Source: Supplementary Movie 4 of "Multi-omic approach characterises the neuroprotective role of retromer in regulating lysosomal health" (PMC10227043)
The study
The authors use human H4 neuroglioma cells with and without VPS35, a core subunit of the Retromer complex. They compare the protein content, RNA and behaviour of lysosomes and related compartments in these cells.

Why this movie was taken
It is a close-up from the wild-type (unedited) control set; a matching set shows VPS35 knockout cells. The cell is co-transfected with LAMP1-GFP (green, a lysosomal membrane protein) and mCherry-LC3 (red, a marker of autophagic compartments). The paper treats a compartment carrying both markers as an autolysosome, formed when an autophagosome fuses with a lysosome. Single merged panel, spinning disk confocal, 37 °C. Live imaging was done in amino acid- and serum-free starvation medium or in full medium; which one was used here is not stated. Capture rate about 2 frames per second according to the methods; the printed clock runs from 0:00:00 to 0:05:01, read as about 5 min. Scale bar 1 µm; printed magnification 192x.

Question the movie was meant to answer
How do the shape and the two labels of autolysosomes in a wild-type cell behave over a few minutes, and does anything change?

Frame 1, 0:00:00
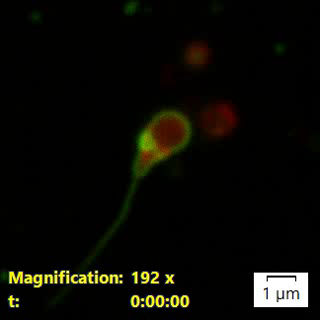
Autophagosomes carry cytoplasm wrapped in LC3-bearing membrane, and they fuse with lysosomes to make autolysosomes, where acid hydrolases digest the load. LAMP1-GFP reports the lysosomal limiting membrane. mCherry-LC3 trapped inside stays visible because mCherry tolerates acid and proteases. The cell must then recover membrane: in other cells, autolysosomes send out LAMP1-positive, LC3-poor tubules that motors pull along microtubules and that pinch off as new lysosomes. This wild-type cell, with Retromer intact, provides the baseline for asking whether losing VPS35 disturbs autolysosome shape and turnover.

Here fusion has already happened in the central organelle: a LAMP1 rim encloses an LC3-filled lumen about 1.5 µm across. Its body tapers into a neck holding a second LC3 pocket beside a dense LAMP1 patch, perhaps folded membrane or a lysosome that is docked or merging. From the neck runs a LAMP1 tubule more than 5 µm long with little LC3, so membrane extends outward while most cargo stays behind. The drawn-out neck suggests pulling, probably by a kinesin, but one frame cannot show whether the tubule is growing, holding or retracting. One neighbour carries LC3 with little LAMP1, probably an unfused autophagosome; a smaller one carries both markers. The scattered LAMP1-only spots are probably small lysosomes or carriers.

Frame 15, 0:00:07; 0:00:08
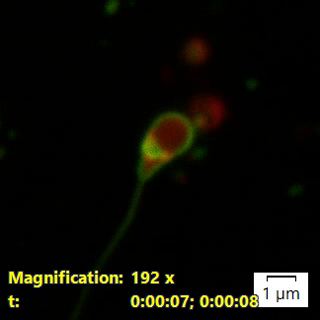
The tubule stays attached and under pull while the autolysosome body barely moves. Over about 8 s it straightens, then bends again near the neck as its far portion swings sideways. That fits a membrane tube tethered to moving microtubules or motors, with its tension rising and easing. No scission is visible, and the tip is out of view, so growth or retraction cannot be judged.

The dense LAMP1 patch shifts from one flank to lie across the neck, between the two LC3 pockets. It seems to sit within the outer rim, favouring a mobile internal compartment or folded membrane over a lysosome docked outside, though a single optical plane cannot settle this.

The LC3-rich neighbour closes its gap to the autolysosome, and a small spot carrying both markers appears between them in the last second or two. This may be a lysosome or a contact site; the lumens remain separate, so fusion is not shown. A short LAMP1 rod passes briefly beside the neighbour, probably a transported tubular carrier.

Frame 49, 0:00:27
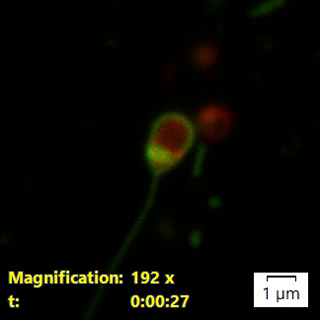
The autolysosome rounds up while its tubule stays attached and grows, so neck membrane is probably being fed into the tubule. At about 11 to 14 s the tubule is nearly straight and the neck sharply pointed. From about 17 s the tubule curves again, and by 27 s the body and neck together are roughly 0.5 µm shorter. The tip lies outside this close-up, but the full-field movie of the same cell shows it advancing in those ten seconds from about 7 to nearly 10 µm from the body. Membrane tension that rounds the body may contribute, but a simple slackening of pull does not fit a growing tubule; no scission is seen.

As the neck shortens, the dense LAMP1 patch spreads across it and the second LC3 pocket is reduced to a thin band. This supports a deformable compartment within the rim, though rotation could contribute.

The neighbour does not fuse: it separates slightly, keeping its LC3 and gaining no clear LAMP1 rim. A LAMP1 strand touches the autolysosome's flank near it at about 20 to 23 s, and a free rod about 1 µm long lies there at 27 s. The rod may have budded off or merely passed by.

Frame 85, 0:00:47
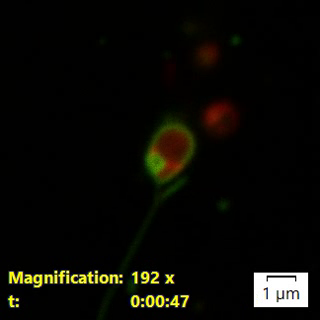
The autolysosome keeps its tubule while its internal compartment becomes more distinct. The dense LAMP1 patch that spanned the neck gathers from about 37 s into a rounded body roughly 0.6 µm across, held against one flank, while LC3-rich material fills the space beside it. By 47 s its edge is slightly brighter than its centre, suggesting a vesicle, perhaps intralumenal or an incompletely merged lysosome, more than loosely folded membrane.

The whole body shifts about 0.3 µm toward the tubule while the more distant LC3 compartment stays nearly still, so this is probably renewed pull rather than drift. The tubule straightens without scission.

A LAMP1 rod, probably the same free carrier throughout, skirts the LC3 neighbour, then returns and by 47 s lies with one end at the tubule base. That reversal suggests transport by opposing motors or switching tracks; contact or fusion with the tubule is unresolved. A faint LAMP1 bump appears at the opposite pole from 43 s, either a bud or a docked vesicle. The neighbour moves slightly away, still unfused.

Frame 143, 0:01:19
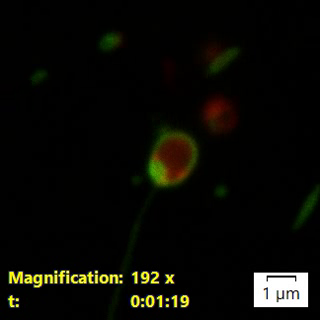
The autolysosome loses most of its remaining neck while its tubule stays attached and lengthens, so its rim rounds up over a narrow tubule base. In the full-field movie of the same cell the tip, out of view here, holds about 10 µm from the body until roughly 60 s, then advances to about 12 µm by 72 s, with a faint extension farther out by 79 s. The neck therefore probably keeps supplying the tubule, and the bow that appears near the tubule base by 79 s need not mean that pull has failed; the tubule may bend around other structures. The internal LAMP1 compartment persists but spreads against the flank by the tubule, and its hollow look fades. That weakens the case for a rigid vesicle, though a tilted vesicle would look similar.

The rod at the tubule base is gone by about 48 s, leaving no sign of stable fusion. Similar rods, about 1 µm long, then appear around the autolysosome, one passing between it and the LC3 neighbour at 74 s, so LAMP1 carrier traffic continues, probably on microtubules. Some show LC3 signal, possibly cargo, or a lag between channels as they move. A bead near the tubule base at 63 to 69 s may be a bulge or a passing vesicle.

The neighbour remains separate; a faint LAMP1 spot at its edge at 79 s could be a docked lysosome. The LAMP1 bump at the far pole persists, favouring attachment.

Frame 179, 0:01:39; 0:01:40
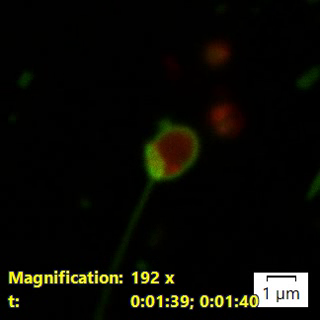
The autolysosome's tubule snaps back from its far end while staying attached at its base, and the LAMP1-rich compartment bulges out with the neck at about the same time. The tip lies outside this close-up, but the full-field movie of the same cell shows it recoiling from about 11 to 8 µm from the body between 86.5 and 89 s, most of it within about 1 s. That is faster than ordinary motor transport, so loss of a tip anchor followed by tension-driven recoil is likely. LAMP1 spots remain where the tip had been, so a distal piece may have been left behind, though scission is not shown. The tip then advances again by about 1 µm by 93 s, so pull resumes.

By about 89 s the LAMP1-rich compartment rounds up at the tubule base, with a waist between it and the LC3-filled body. By 99 s it is flattened into a lens against the flank, its inner boundary smooth and nearly straight. Because it now forms part of the outer contour, I would revise the earlier preference for an intralumenal vesicle: an incompletely merged lysosome pressed against the main compartment fits better, with the tubule probably leaving from its side. Returned membrane and changing tension probably reshape the pair together.

LAMP1 beads on or against the tubule at about 83–86, 93 and 96 s are probably passing carriers, since one drifts in from the side. The far-pole bump rounds up but stays attached. The LC3 neighbour remains unfused. The more distant LC3 compartment shows mixed LAMP1 and LC3 signal after a LAMP1 rod leaves it, but a focus change could contribute.

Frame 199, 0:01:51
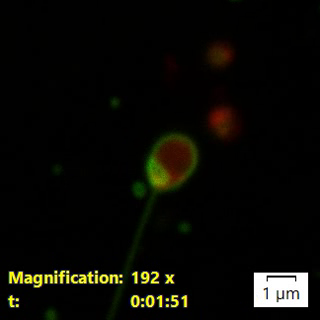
The autolysosome releases the LAMP1 bump it has carried since about 43 s, while keeping its tubule. The bump is still at the far pole at about 103 s, when a short LAMP1 spike also projects from the LAMP1-rich compartment's flank. From about 104 to 105 s it appears to slide along the rim to that flank, and by 106 s it has lifted off as a round, LC3-poor vesicle, leaving nothing at the pole. The free vesicle hovers beside the organelle until about 109 s, then moves roughly 1.8 µm to the tubule base by 111 s, at a motor-like speed near 0.8 µm/s. Its sliding favours release of a docked lysosome or carrier over scission of a bud at the pole, although it covers most of the distance between two frames and a thin tether could be missed.

The LAMP1-rich compartment swings outward, exposing LC3-rich material at the tubule base from about 101 to 107 s, then slides back toward it. The tubule therefore more likely arises from the main compartment's membrane, not from the LAMP1-rich compartment as I suggested earlier. The LC3 neighbour stays separate, though a LAMP1-tinged patch persists on it, perhaps a docked lysosome.

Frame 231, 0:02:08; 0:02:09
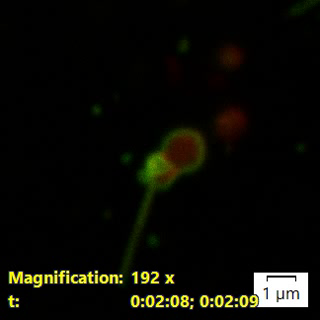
The autolysosome's long tubule collapses, and within the same two seconds its body constricts in two. The tip is still out of view here, but the full-field movie of the same cell shows it recoiling from about 10 to under 5 µm from the body between 127 and 129 s, at up to 3–4 µm/s, with no new fragment left behind. The remaining tubule thickens as it shortens. That speed exceeds ordinary motor transport, so loss of the tip anchor followed by tension-driven recoil fits best.

Before this, the vesicle beside the tubule base closes onto the LAMP1-rich compartment by about 117 s and stays against it to 128 s, so it has probably docked; fusion is unresolved. From 120 to 126 s the LAMP1-rich compartment spreads across the lumen like a partition, isolating an LC3 pocket near the tubule. As the tubule recoils, a waist forms at this boundary, leaving a round LC3-filled body joined to a smaller lobe that carries the LAMP1-rich compartment, LC3 pocket and tubule. Lost pull and returning membrane probably drive this constriction, perhaps helped by the partition. The lobes remain in contact, so fission is not shown. The LC3 neighbour stays unfused.

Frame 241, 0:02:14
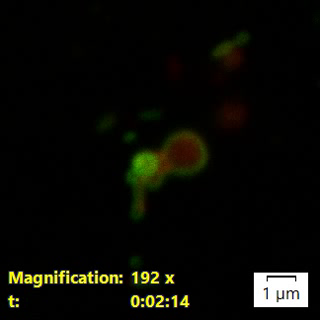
The autolysosome draws the last of its tubule back in, so membrane exported for minutes returns to the body. The tip comes into view by 130 s with about 2.5 µm of tubule left, holds there for some 2 s, then shortens to about 1.3 µm by 134 s. This stop-and-go retraction suggests that motor or microtubule attachments gave way in turn, letting membrane tension pull the tube in; in other cells dynein can also retract lysosomal tubules (PMC11188082), so the slower steps could be motor-driven. The stub thickens and carries LC3 signal, perhaps as lumenal material enters the widened tube, though channel lag could contribute.

The LAMP1-rich compartment rounds up and moves aside, the small vesicle still docked. LC3-rich material now bridges the waist, so the earlier partition did not seal off the lobe, and fission has not occurred. A LAMP1 rod reaches the distant LC3 compartment; contact is clear, fusion unresolved.

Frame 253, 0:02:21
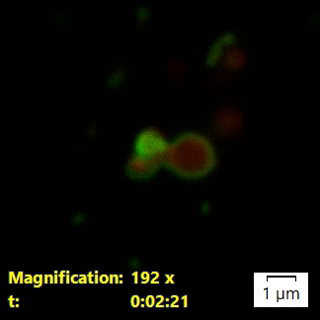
The autolysosome finishes reclaiming its tubule, and the returned membrane and contents form a rounded side lobe. The stub loses nearly half its length in the first second, then shortens more slowly, swings sideways and merges into an LC3-filled, LAMP1-rimmed lobe by about 140 s. LC3 material persists there as the stub widens, supporting the earlier idea that lumenal content entered it rather than channel lag alone. The main body meanwhile shifts about 0.25 µm away from the former tubule, as expected if an outward pull is lost.

The LAMP1-rich compartment pivots outward around the lobe and remains distinct, so complete merging has not occurred. The docked vesicle can no longer be told apart from the lobe's rim; fusion or overlap could explain that. The connection to the main body narrows into a waist by 141 s, but LC3 signal still bridges it, so fission is not shown.

The LAMP1 rod at the distant LC3 compartment curves around its edge, favouring docking over full fusion. The nearer LC3 neighbour remains unfused.

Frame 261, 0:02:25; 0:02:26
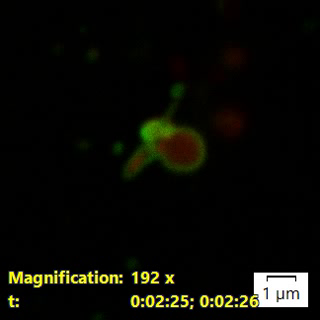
The autolysosome begins exporting membrane again, now from two sites. Between about 142 and 144 s the rounded lobe left by the reclaimed tubule stretches into a tapered stub roughly 1.3 µm long, still carrying LC3, then holds. Its tip moves outward, so a motor has probably re-engaged; the earlier retraction was a reversal, not a final collapse.

A LAMP1 bead appears at the rim of the LAMP1-rich compartment by about 142.5 s and moves away to about 1 µm by 145 s, trailing a thin stalk. This fits a new motor-pulled tubule with a swollen tip, though a docked vesicle could instead be drawing out a tether. The stalk meets the junction between the LAMP1-rich compartment and the main body, leaving its source unclear; no scission is visible.

The main body meanwhile moves about 0.3 µm toward these sites and the waist shortens and broadens, weakening the case for imminent fission. The LAMP1 rod leaves the distant LC3 compartment, so that contact was transient.

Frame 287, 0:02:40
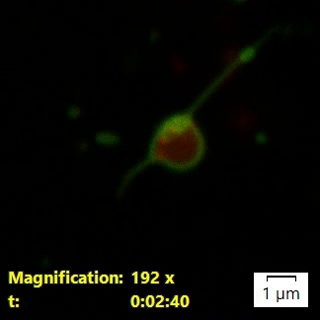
The autolysosome rapidly extends its new tubule while reshaping the old stub into a second, thin one. The new tubule grows from about 1 µm at 145 s to more than 4 µm by 160 s. Its leading bead advances with the tip until about 149 s, then leaves it: a gap opens by 150 s and the bead runs ahead at about 0.9 µm/s, while the tubule draws back slightly before growing on without it. This is the clearest candidate so far for scission at a tubule tip, although a docked carrier letting go would look the same. The tubule does not need the bead to grow, so it is a true tubule and not just that vesicle's tether. A second LAMP1 bead then arrives from beyond and moves inward along the tubule from about 156 to 160 s, so it is a carrier and not a swelling. In the full-field movie this tubule points toward the perinuclear lysosome cluster, opposite to the old one, so dynein is a plausible motor; microtubules are unlabelled.

The old stub narrows from about 150 s and loses most of its LC3 signal, while an LC3 pocket persists at its base. Narrowing probably forces lumenal content back into the body, sorting membrane from cargo.

The waist disappears and the LAMP1-rich compartment becomes a cap within the rounder outline, arguing further against fission. LC3 extends close to the new tubule's base, suggesting that it arises from the shared outer membrane. A LAMP1 carrier contacts the cap near 153 s, without clear fusion.

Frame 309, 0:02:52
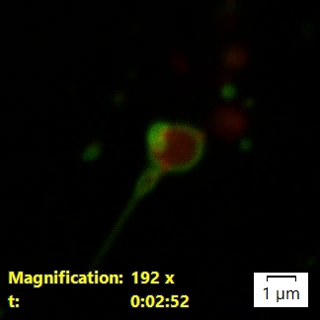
The autolysosome abruptly loses one tubule while extending the other, so membrane export shifts to the opposite side. The newer tubule still spans more than 3 µm at 166 s, but by 168 s only a short stub remains, which is absorbed by 170 s. This speed fits recoil under membrane tension after a motor lets go, though distal scission could have contributed. The LAMP1 carrier that had moved in along this tubule stays beside it from 162 s, is carried about 1.3 µm back toward the body as the tubule recoils between 167 and 169 s, and then remains free. It was therefore probably docked on the tubule or on the same track, not part of it.

The older tubule lengthens from about 2 µm to at least 4 µm, mostly after 166 s. An LC3-containing, LAMP1-rimmed swelling forms at its base and moves slightly outward, leaving a narrow neck; returned membrane and displaced lumen may feed it. Sorting is therefore incomplete, and fission is not shown. The LAMP1-rich compartment rounds up and slides around the flank, still distinct.

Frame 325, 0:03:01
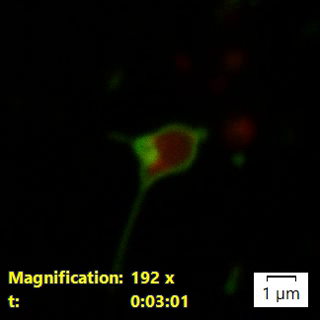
The autolysosome now comes under pull at several points, so its rounded body is drawn into an angular shape. The LAMP1-rich compartment sharpens into a corner by 174 s, and a thin, LC3-poor tubule emerges there from about 175 s. It reaches roughly 1 µm by 181 s and is still growing slowly. A newly engaged motor probably started it, though whether it draws on that compartment or the shared outer membrane is unclear.

The LC3-containing swelling on the older tubule merges back into the body by about 177 s, leaving a tapered neck with LC3 at its base. The swelling was therefore a reversible pocket, not an early fission product. The tubule stays attached and swings sideways by 181 s.

A LAMP1 vesicle slips between the autolysosome and its LC3 neighbour at 174 s; by 175 s a LAMP1 bump sits on the facing corner and persists. The vesicle probably docked, although an outward-pulled bud could look similar. The neighbour moves about 0.5 µm away, still unfused.

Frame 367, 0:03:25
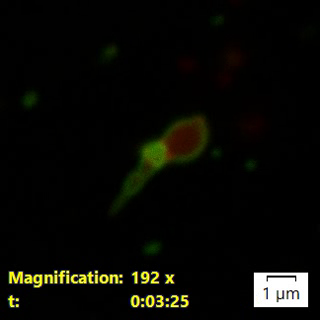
The autolysosome loses its side tubule, then takes most of its long tubule back. The thin side tubule lengthens to about 1.5 µm and is still whole at 188.5 s, then is gone one frame later, at 189 s. A LAMP1 bump that had appeared beside its base at about 186 s is by then a brighter bead lifting off that corner; it is free by 190 s and travels out along the vanished tubule's path, passing 2 µm by 193 s. The tubule may have collapsed into a bead that was then cut free, making this a second scission candidate, or a docked vesicle may have left as the tubule recoiled. With that sideways pull lost, the organelle turns into line with its remaining tubule.

That tubule's tip is in view by 193 s, about 3 µm out, and holds to 197 s. By 201 s the tubule has shortened to a thick stub of roughly 2 µm, which then stalls or re-extends slightly. LC3 enters the stub, as in the earlier retraction, so shortening again widens the tube and readmits lumen.

A waist forms as the LAMP1-rich compartment fills the junction between the LC3 body and stub; a similar constriction reversed earlier, and fission is not shown. The facing-corner LAMP1 bump was transient, gone by 185 s, though that corner stays pointed and briefly spikes at 201 s. The LC3 neighbour remains unfused; its flickering brightness probably reflects focus.

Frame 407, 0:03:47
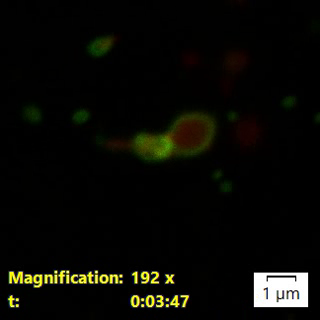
The autolysosome reclaims its old tubule while an unusual LC3-rich, LAMP1-poor process emerges beside it. The tubule first thins and lengthens slightly, to about 212 s, then collapses by 216 s into a thick stub of roughly 1.2 µm. The stub swings sideways and merges by 223 s into a lobe containing LC3. Lost motor pull probably lets membrane tension draw it in, and the main body rounds up.

The new process is a nub at about 206 s, before the old tubule collapses, is clear by 212 s and about 1.3 µm long at 227 s, with weak LAMP1 near its tip. Its persistence argues against channel lag alone. It could be a tubule exporting autophagosomal components, which autolysosomes in other cells retrieve through a sorting nexin complex (PMC10968809), or a separate LC3 structure in contact. If it is a tubule, export is not always LC3-poor, as earlier notes implied.

The lobe, including the LAMP1-rich compartment, swings into line with this process, suggesting a shifted pull. The waist to the main body sharpens, but fission is not shown. A vesicle carrying LAMP1 and some LC3 passes nearby; the LC3 neighbour remains unfused.

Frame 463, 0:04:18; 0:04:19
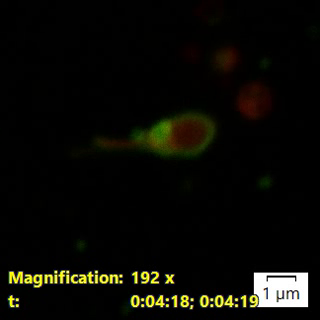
The autolysosome resolves its constriction again and keeps exporting membrane through the LC3-rich process, which now looks like a true tubule. It lengthens gradually from about 1.3 to 2 µm by 253 s. LAMP1 signal becomes clearer toward its far end by 254 s, and its LC3 remains continuous with the neck. That makes a separate LC3 structure less likely and supports export of some autophagosomal components, though the tubule could simply contain lumenal material. A faint segment carrying both markers lies beyond it from about 230 s, separated by a dim gap; the growing tip closes that gap by about 253 s, then swings off to one side by 256 to 258 s. The segment is therefore probably a separate object on the same track, not the tubule's own extension.

The waist stays visible to about 243 s, then broadens until body and lobe form one teardrop pointing along the tubule, probably as lobe membrane and contents return to the body under axial pull. The LAMP1-rich compartment slides from one flank to the other, still distinct. A LAMP1 bead beside the tubule base at 258 s may be docked or passing.

A LAMP1 rod about 1.3 µm long crosses the LC3 neighbour between 232 and 243 s, then leaves. The neighbour gains no LAMP1 rim and moves about 1 µm, so contact again does not lead to visible fusion.

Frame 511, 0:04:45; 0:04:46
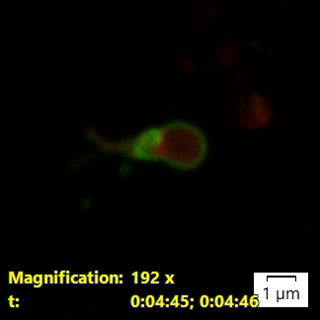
The autolysosome partly reclaims its LC3-rich tubule, then extends it again in a new direction. The tubule shortens to about 1 µm by 263 s as LAMP1 signal gathers at its base, perhaps the bead that had lain beside it, and regrows to roughly 1.7 µm by 283 s. Its outer half swings sideways between 276 and 283 s, as if its tip tether or microtubule had shifted. The faint segment beyond, which carries both markers weakly, neither retreats nor swings with it, so it is unlikely to be the tubule's own end; it could be a separate carrier or a detached distal piece. No break was caught, so scission is not shown.

The body changes from teardrop to round with a waist by 276 s, as the LAMP1-rich compartment fills the neck again. That compartment then shows a dimmer centre inside a curved LAMP1 edge, with LC3 lying beneath it. This renews the case for a vesicle with its own membrane, still incompletely merged. LC3 continuity across the waist argues against completed fission.

A LAMP1 vesicle lingers beside the tubule base from 276 s, close but not visibly fused. The LC3 neighbour remains unfused; the more distant compartment's dimming could be defocus.

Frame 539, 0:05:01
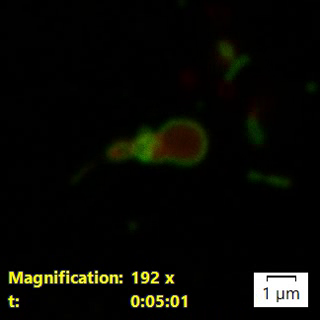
The autolysosome reclaims its LC3-rich tubule, ending the movie as it spent much of it: membrane is pulled out, then mostly taken back without confirmed scission. The tubule keeps its length until about 291 s, then shortens to a tapered stub by 296 s. By 298 s its end swells, and by 301 s it is a rounded, LAMP1-rimmed lobe holding LC3, as expected if motor pull fails and lumen fills the shortened tube. The faint segment beyond stays behind, clearly separated, which confirms that it was not the tubule's end; it may be a separate carrier or a detached piece.

The LAMP1-rich compartment still plugs the neck, incompletely merged after five minutes. A LAMP1 bump appears beside it from 296 s, a docked vesicle or bud.

The LC3 neighbour shows a LAMP1 patch from about 290 s, perhaps a docked lysosome, then dims strongly between about 297 and 299 s, before a LAMP1 carrier reaches its position at 301 s. Leaving the focal plane is likelier than digestion that fast, and the carrier did not cause the dimming; fusion is not shown.

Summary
The autolysosome digests cargo inside a LAMP1 membrane left by autophagosome–lysosome fusion. To recycle membrane, motors can pull it into tubules, while membrane tension draws it back. Here the organelle has already fused at 0:00: a LAMP1 rim encloses an LC3-filled lumen about 1.5 µm across, with a LAMP1 tubule longer than 5 µm. The tubule's tip lies mostly outside this close-up, but the full-field movie of the same cell shows it growing from about 7 to 12 µm from the body by 1:12, as the neck shortens, then snapping back about 3 µm at 1:27. It collapses from about 10 µm at 2:07, at up to 3–4 µm/s, and is reabsorbed by 2:21 as LC3 fills a shortened side lobe. From about 2:22 the organelle exports membrane again. One tubule sheds a LAMP1 bead from its tip at 2:29, exceeds 4 µm by 2:40 and is lost by 2:50; the older stub re-extends, then retracts in steps between about 3:17 and 3:43. A thin side tubule vanishes at 3:09 as a LAMP1 bead leaves. An LC3-rich process emerges at about 3:26, reaches about 2 µm, and is reclaimed by 5:01. Waists form and relax without confirmed fission. A LAMP1-rich compartment stays distinct throughout, and LAMP1 carriers pass or dock. The recoils are faster than ordinary motor transport, which favours tension; motors and tension themselves were not measured.

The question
The movie answers this partly. The wild-type autolysosome changes shape strongly, cycling between tapered with a long tubule (0:00), rounder with a tubule (1:40), two-lobed (2:21), tapered with a stub (3:25) and body-plus-lobe (5:01). Its labels keep their basic arrangement: LAMP1 stays on the rim and LC3 in the lumen. The early tubules carry little LC3, but LC3 enters shortened stubs and the late process. Lumenal LC3 signal falls by about a third, but LC3 signal across the whole field falls by about half, so bleaching can explain it and no cargo loss is shown; mCherry's stability would also hide digestion. Scission has two good candidates (2:29 and 3:09) but, like fusion, remains unproven, partly because one optical plane misses events. No other LC3 body in the full-field view bears a comparable tubule, so one organelle in an unstated medium cannot establish typical wild-type behaviour. The matching knockout close-up shows clustered LC3-bright bodies without an evident long tubule, but a single pair of cells cannot show VPS35's role.

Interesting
The LAMP1-rich compartment deforms and moves around the autolysosome for five minutes without fully merging. It may be a lysosome with stalled fusion, an intralumenal vesicle or folded membrane. Its persistence is clear, its identity uncertain. Correlative electron microscopy and dextran content mixing would separate these.

The LC3-rich process (about 3:26 to 4:56) may recycle autophagosomal components, or simply hold lumenal cargo. I am moderately confident it is a tubule, since it retracts into a lobe, but not of what it carries. Co-imaging syntaxin 17 and a lumenal dextran, with both channels captured simultaneously, would test this.

Repeated retraction suggests that tubule formation alone does not commit membrane to new lysosomes; scission, or sustained motor attachment, may be limiting. Retraction is well supported, this interpretation tentative. In other cells dynein also retracts lysosomal tubules (PMC11188082), so motor-driven return remains possible for the slower steps. Fast volumetric imaging with microtubules labelled, comparing kinesin-1 or dynamin 2 depletion and VPS35 knockout, could show whether each tubule detaches, retracts or is cut.

